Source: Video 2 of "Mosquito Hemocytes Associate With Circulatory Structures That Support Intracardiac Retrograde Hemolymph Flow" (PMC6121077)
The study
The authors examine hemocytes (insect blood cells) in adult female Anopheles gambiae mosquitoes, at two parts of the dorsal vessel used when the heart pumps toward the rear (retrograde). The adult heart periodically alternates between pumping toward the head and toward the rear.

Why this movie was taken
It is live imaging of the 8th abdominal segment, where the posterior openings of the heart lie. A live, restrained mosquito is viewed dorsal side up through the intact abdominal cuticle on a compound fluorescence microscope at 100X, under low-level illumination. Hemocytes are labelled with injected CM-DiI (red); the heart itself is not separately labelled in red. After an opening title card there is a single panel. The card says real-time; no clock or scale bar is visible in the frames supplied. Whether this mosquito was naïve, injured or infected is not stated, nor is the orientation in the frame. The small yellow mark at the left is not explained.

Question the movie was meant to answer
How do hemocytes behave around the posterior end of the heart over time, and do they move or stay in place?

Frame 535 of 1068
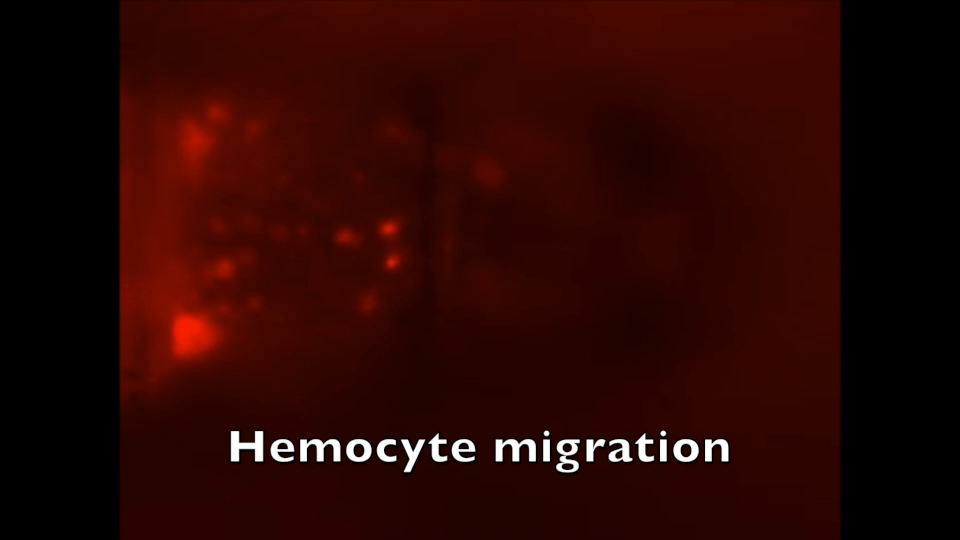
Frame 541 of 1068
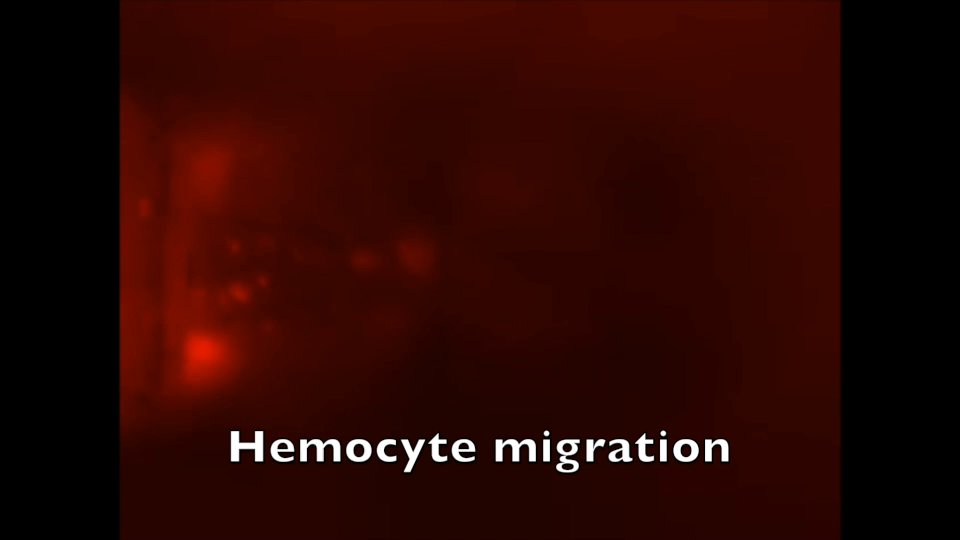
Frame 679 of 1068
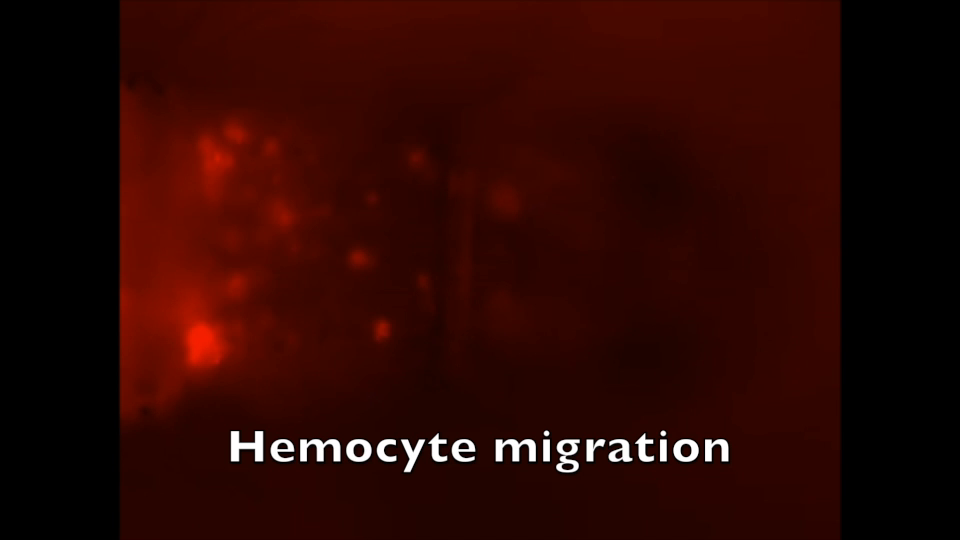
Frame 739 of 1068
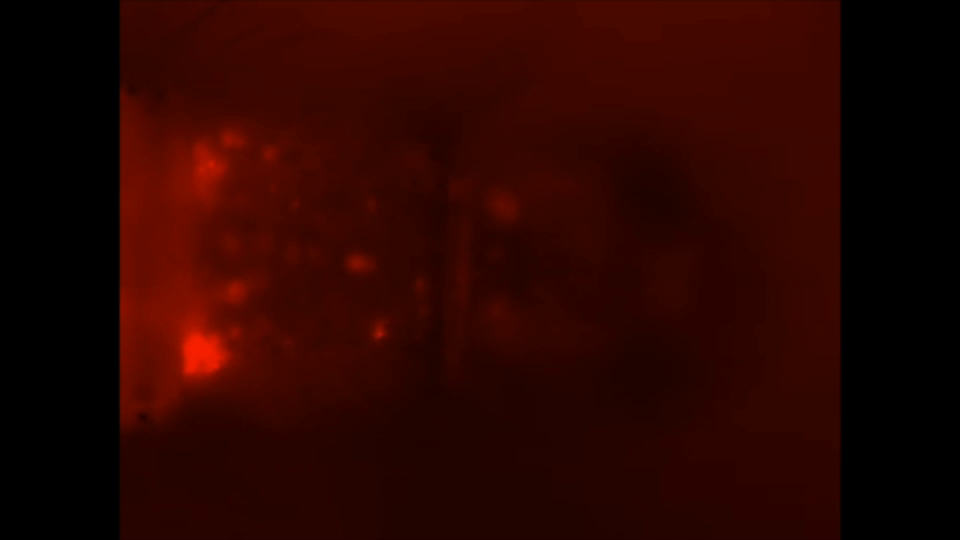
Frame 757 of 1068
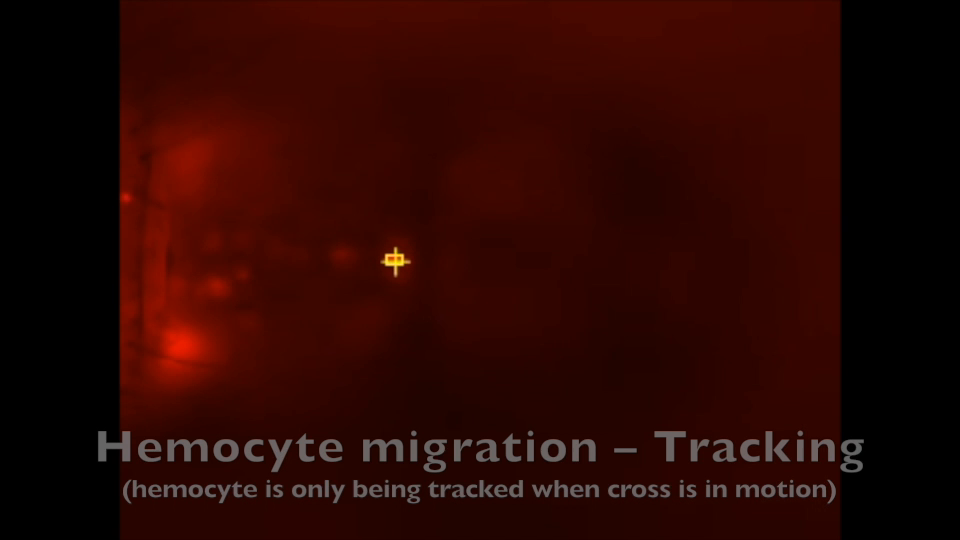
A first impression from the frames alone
The loosened hemocyte stops swinging and parks against a fixed neighbour for about 70 frames before it leaves. Seen: the cell swings repeatedly, then overlaps the neighbour and stays there as a much brighter, rounder and apparently larger signal (609, 640, 670). By 670 the neighbour shows again just behind it. By 679 the cell is gone from that spot and the neighbour is unchanged. The background contrasts sessile with circulating cells, but this cell passes through an intermediate state: tethered and mobile, then arrested, then free. Inference: brief re-capture by another hemocyte or its patch of substrate, with rounding as adhesion is lost. A change of depth and overlap of two signals could also raise brightness. Contact may be coincidental, because only one event is shown.

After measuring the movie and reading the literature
Loosened mosquito blood cell pauses and creeps before leaving
In one movie, one blood cell that was swinging near the rear of a mosquito's heart stayed nearly still for about nine camera images beside a fixed blood cell, crept past it and was carried away, but the movie cannot show what held it.

Mosquito hemocytes are usually described as either drifting in the hemolymph or stuck to tissue. This clip follows one cell, in one animal, that swings near the rear of the heart, halts, and is swept forward. The first reader proposed recapture by a fixed neighbour, with rounding as it let go.

What cannot be tested comes first. There is no flow marker, heart label or depth, so adhesion is inferred. The one check available, whether the halted cell moves with the tissue, was weak: r = 0.39 and 0.60 over eight steps, p = 0.07. With one event, a role for the neighbour cannot be tested.

The halt itself is real. The cell swings up to about 599, stays as a stable blob from about 601-605 to 669, and is gone by 679. All eight steps in the halt are under 8 px, whereas four of the six before it were 12-50 px. Each camera image is held for about eight file frames, so this is eight or nine images, about 2.3 s if the file runs at 30 fps, which I could not verify.

It was not parked in one place. The neighbour keeps a fixed offset to another resident spot, so its position is known even when covered. Around it the cell creeps from the right to the left, and separation grows from 9-13 to 26 px before it leaves. The cell also halts for two images at four other places, and random points here are often near a fixed spot: 54% within 25 px. Contact with the neighbour is therefore not shown to matter.

The swelling is not good evidence of rounding. The flat top is display clipping, although some broadening remains in a clipping-aware fit. Collected light rose two- to threefold and fell again after release. The neighbour's light is too small to explain this, and a reference spot was already dimming when the cell was brightest. Depth, a clearer patch of cuticle or a second cell remain possible.

My best reading is a brief arrest with creep at the heart surface (about 50%), with a lull in flow the main rival (25%) and capture by the neighbour less likely (15%).

The paper reports release, binding and detachment here but no arrest, and none of its five figures plots it. Its tracking cross glides ahead during the last images of the pause. King and Hillyer 2012 already show hemocytes adhering to heart muscle, gliding, and binding each other. What is left as new is one short arrest inside a release. Many releases imaged with depth and a flow marker would decide it.

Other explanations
1) Lull, eddy or pocket in flow, no adhesion (about 25%). FOR: weak co-motion with tissue, stop-and-go travel before and after. AGAINST: four to five times longer than the other halts. 
2) Capture specifically by the neighbouring hemocyte (about 15%). FOR: overlap in projection, and the long halt is the one beside it. AGAINST: it passes from one side to the other and is 26 px off while still arrested; 22% of random points lie within 15 px of some static spot and 54% within 25 px; the other four halts show no visible overlap with a comparably bright fixed cell. 
3) A second labelled cell joined it, or other (about 10%). FOR: two- to threefold flux. AGAINST: one cell seen before and after. 
Brightness only: overlap of two signals rejected as main cause, since flux peaks at 659-663 with the neighbour already separate. Whole-field refocus alone insufficient: the reference spot peaks at 621-637 (124-127) and falls to 74 by 667, while the cell is brightest at 659-663. Change of the cell's own depth not excluded; it might also be what makes it look still. Splicing: a refocus jump at 541 precedes the event; none lies within it.

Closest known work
PMC3510235 (opened; King and Hillyer 2012), nearest: hemocytes flowing into the pericardium of A. gambiae adhere to heart muscle, glide at a median 1.2 um/s, and bind the musculature and each other. Same: arrest, slow creep, contact. Differs: arrival and retention after infection at the periostial regions. Left as new: one short arrest inside a release, at the rear of the heart. 
PMC6121077 (source, opened): same release, no arrest described; cites Sigle and Hillyer 2016 for attachment and detachment (not opened). 
PMC3660217 (opened at keywords): maps circulating and sessile hemocytes; release of sessile cells mentioned as a hypothesis. 
PMC4359741 (opened at keywords): Eater is required for Drosophila larval hemocytes to be sessile and to spread; a mechanism lead only. 
Six searches: no title or abstract shown described such an arrest.

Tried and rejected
Went against my reading: co-motion with tissue during arrest is weak (r = 0.39 and 0.60, p = 0.07), so I withdrew my earlier statement that the cell follows the tissue; short halts also occur at four other places; some broadening remains after the clipping fit. Rejected: overlap as main cause of brightening; whole-field refocus as sole cause; parking on the neighbour's centre; a splice within the event. Inconclusive: Video 1 search (17 candidates); random-site comparison with one event. Failed: tissue-pulsation measure by image registration gave an error and no result, so whether heartbeat or flow changed during the arrest, or reversed at release, is untested.

